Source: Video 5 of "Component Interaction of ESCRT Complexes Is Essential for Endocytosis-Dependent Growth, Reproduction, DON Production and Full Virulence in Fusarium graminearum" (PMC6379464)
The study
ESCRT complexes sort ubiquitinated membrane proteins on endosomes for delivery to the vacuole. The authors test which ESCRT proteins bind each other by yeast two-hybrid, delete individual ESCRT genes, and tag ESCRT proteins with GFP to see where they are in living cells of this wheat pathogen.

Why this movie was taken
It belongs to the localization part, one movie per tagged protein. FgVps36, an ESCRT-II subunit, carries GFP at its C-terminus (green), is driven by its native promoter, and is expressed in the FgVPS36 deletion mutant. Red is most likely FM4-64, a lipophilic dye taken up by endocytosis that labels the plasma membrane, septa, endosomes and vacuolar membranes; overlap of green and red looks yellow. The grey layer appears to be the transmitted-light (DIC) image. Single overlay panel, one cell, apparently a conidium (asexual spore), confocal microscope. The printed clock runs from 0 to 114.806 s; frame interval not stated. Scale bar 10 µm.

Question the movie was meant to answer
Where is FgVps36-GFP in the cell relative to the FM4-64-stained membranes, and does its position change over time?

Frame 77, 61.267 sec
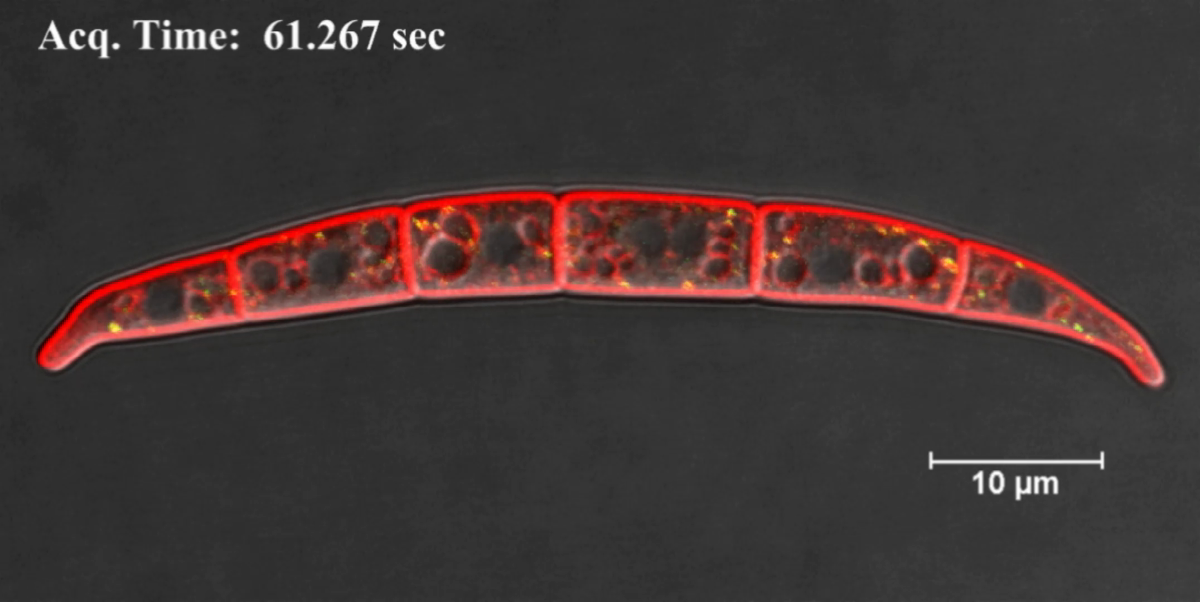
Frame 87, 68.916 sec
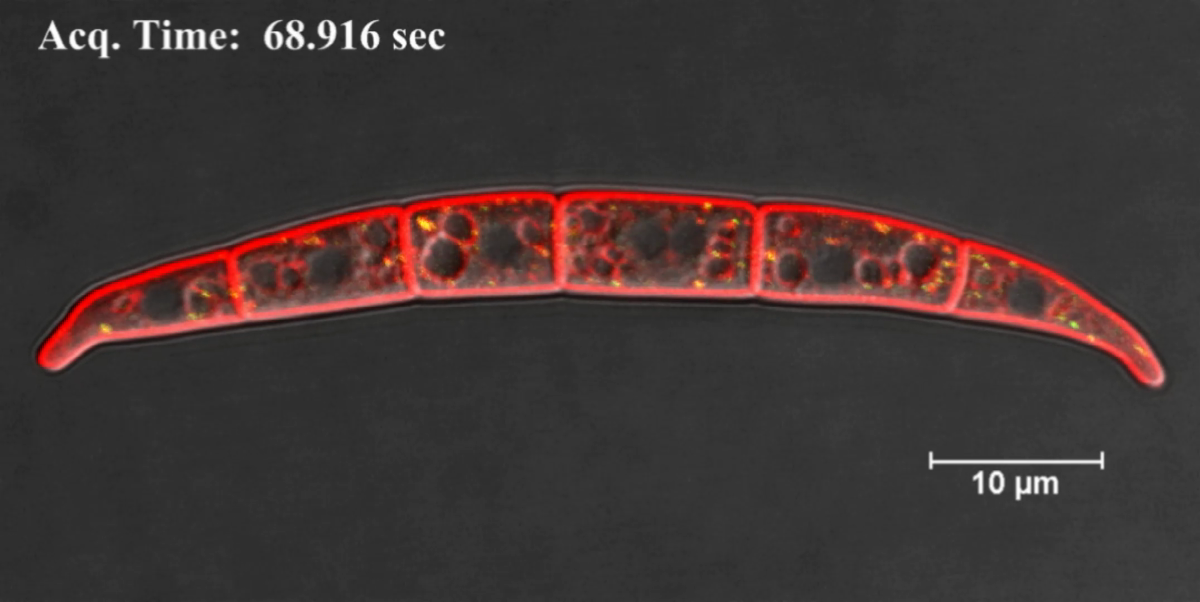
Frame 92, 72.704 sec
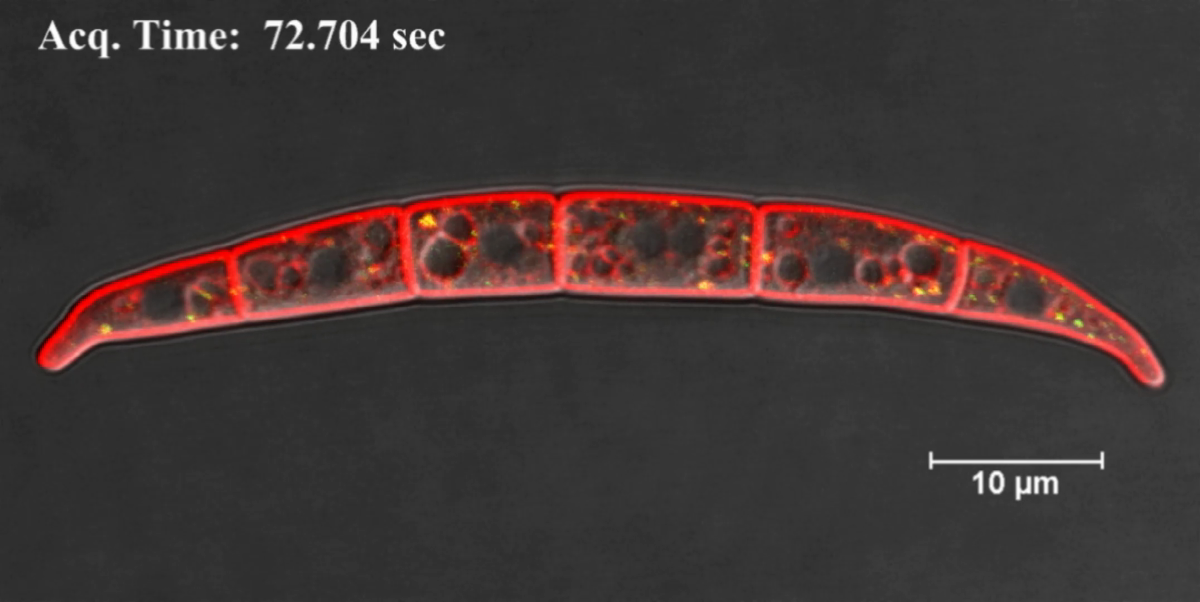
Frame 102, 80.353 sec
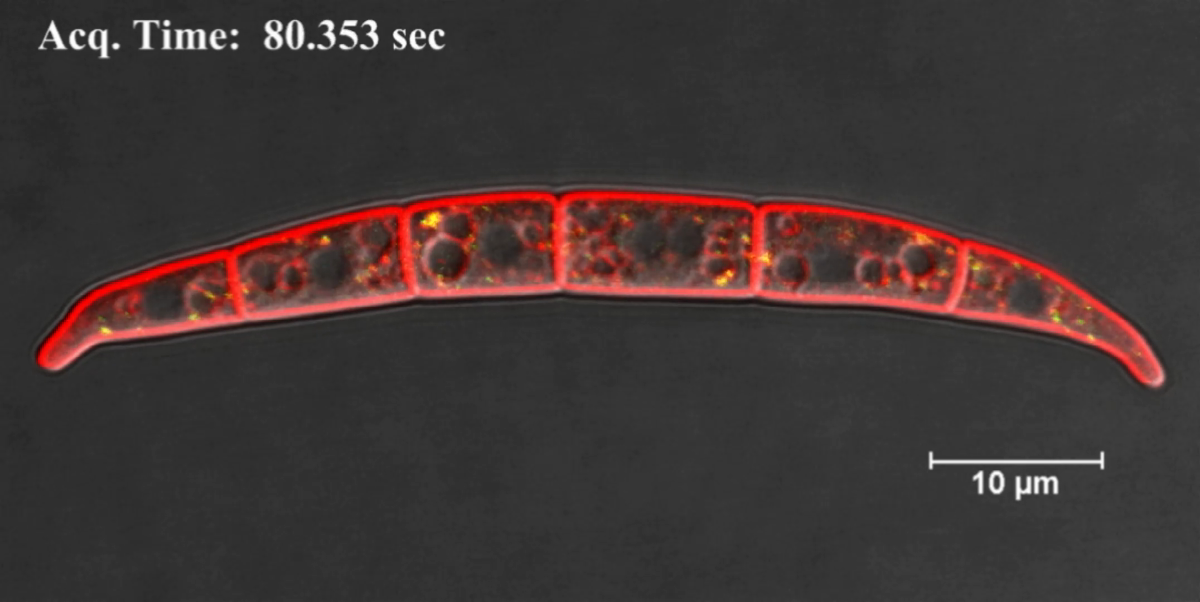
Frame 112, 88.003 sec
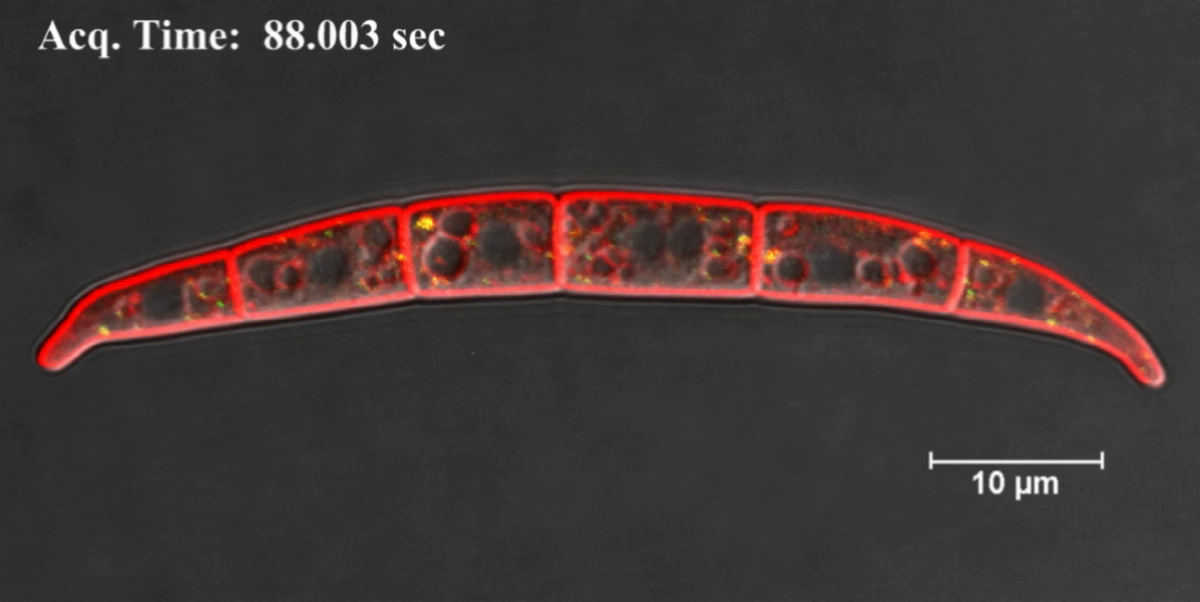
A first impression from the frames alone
One of six compartments builds a lasting FgVps36 depot beside a vacuole. Seen: a cluster appears at 57.4 s and becomes one of the brightest FgVps36 structures in the conidium. The notes put its gain at about fivefold by 88.0 s. It loosens around 99-111 s and is compact again at 114.8 s. Clusters elsewhere usually last one to three scans. The neighbouring vacuoles stay intact and the group never visibly enters them. Established: ESCRT-II normally cycles on and off endosomes, and stalled sorting in yeast enlarges endosomes beside the vacuole. Inference: this may be a docking or waiting site for late endosomes, a track junction, or a local slowing of ESCRT release, perhaps helped by the C-terminal tag. Its presence in one compartment only would suggest each compartment controls its own endosome traffic.

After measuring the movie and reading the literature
Lasting ESCRT clumps form beside spore vacuoles
In one Fusarium spore a clump of labelled membranes gathers between a vacuole and a cross-wall and stays for about a minute, and clumps that last at least half a minute appear in spores of four of the five other tagged ESCRT proteins (five of six spores in all), so it is not peculiar to one compartment or one protein.

What could not be tested comes first: without z-stacks, endosomes arriving from other depths cannot be excluded, and without an untagged control neither can a tag effect.

The depot itself is real. In the third compartment of the FgVps36-GFP conidium a clump appears at 57.4 s between the smaller vacuole and the septum, peaks at about 80-92 s, loosens at 99-111 s and is compact but dimmer at the end. Over 31 independent scans it stays above the 97th percentile of local GFP for the last 16, the longest run in that cell, and reaches 21% of the cell's punctate GFP at its peak. It grows about 2.8-fold from first appearance. There was no drift or focus jump. The pocket had already held a punctum at 19-38 s, and other sites last up to seven scans.

Red is high in the same pixels, so membrane is probably there, and the lobed, changing outline suits a group of endosomes. GFP in the rest of the compartment is lower while the depot is large. Three measurements limit this reading: the compartment total doubles; scan-to-scan changes do not mirror each other; and in the last scans depot, rest and total fall together. Gathering from within the plane is therefore at best part of the story.

The clump is not special to one compartment or to Vps36. Four of five other movies, one cell each, have a site lasting eight or more scans; Vps28 does not. Build-up during the movie is seen in three of six cells. Independent control by each compartment has little support.

The source text speaks of mobile puncta adjacent to the vacuolar membrane and does not discuss lasting clumps in the passages read, though its hyphal figure shows some large ones. Nearest is yeast, where long-lived, low-mobility perivacuolar ESCRT objects proved to be small clusters of MVBs. In Aspergillus, Vps32-GFP forms static vacuole-side aggregates blamed on failed release. As all strains here are C-terminally tagged, that rival stays alive.

One pattern was unexpected. Seven of eight lasting sites lie within 1.3 um of a septum, the eighth about 6 um away in a terminal compartment. Punctate GFP is enriched near septa in all six cells, but short-lived sites share the bias, vacuoles may push endosomes there, and the cut-off was chosen afterwards. A blind count over many conidia with z-stacks, a Rab7 marker and an N-terminal tag would settle it.

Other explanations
1. Endosomes or a pre-existing cluster moving into the focal plane: about 20% as the whole story, likely as a contributor. For: single plane, compartment total doubles. Against: no DIC focus change, persistence for 58 s among mobile puncta, lower GFP in the rest of the compartment. This is the reader's own refuting test and it cannot be run without z-stacks.
2. Slow ESCRT release or mild aggregation caused by the C-terminal GFP: about 20%, compatible with the best explanation. For: Aspergillus Vps32-GFP forms FM4-64-positive vacuole-side aggregates because it cannot dissociate; every strain here is C-terminally tagged, so recurrence in the other movies does not argue against it. Against: clumps shuffle and partly disperse.
3. Each compartment controlling its own traffic (first reader): under 10%. Other cells show two long-lived sites in different compartments (Vps23, Vps25), and one large clump among six compartments is expected from few random events.
4. Class E-like compartment through incomplete complementation: about 5%. Vacuole membranes are FM4-64 positive in the movie, which the text says mutants fail to achieve after 1-2 h; that comparison is mycelium against conidium.
5. Bleed-through or video artefact: under 3%.

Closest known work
Nearest: PMC5665648 (opened): yeast Snf7/Vps24/Vps4-eGFP form small mobile class I puncta and larger, brighter, low-mobility perivacuolar class II objects; electron microscopy shows class II are pairs or small clusters of MVBs, and a long-lived track is shown. Same: bright, slow, long-lived vacuole-side ESCRT clusters. Differs: yeast, ESCRT-III/Vps4, no septa, no build-up of a cluster in the passages read.
PMC2884189 (opened): Aspergillus Vps32-GFP/mRFP in static FM4-64-positive aggregates beside vacuoles, often at vacuole-vacuole junctions, attributed to failure to dissociate. Same: filamentous ascomycete, same place, same tag end likely. Differs: ESCRT-III, hyphae, not seen forming.
PMC10441910 (opened): F. graminearum retromer and Rab puncta; no lasting clusters in the passages read.
PMC5415202 and PMC9882315: seen in search results only.
Left as new: watching such a clump build up within a minute in a Fusarium conidium with ESCRT-II, and a possible bias toward septa.

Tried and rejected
First crops missed the depot. Automatic septum detection took vacuole membranes for septa; its septal ratios (0.95-1.46) were discarded, and the test was redone with septa fixed partly by eye. Drift, focus jump and repeated frames rejected as cause. Direct scan-to-scan transfer from the rest of the compartment tested and not found (rho +0.15). 'One compartment only' rejected as a general statement: 4 of 5 other cells have lasting sites, two of them in two compartments.

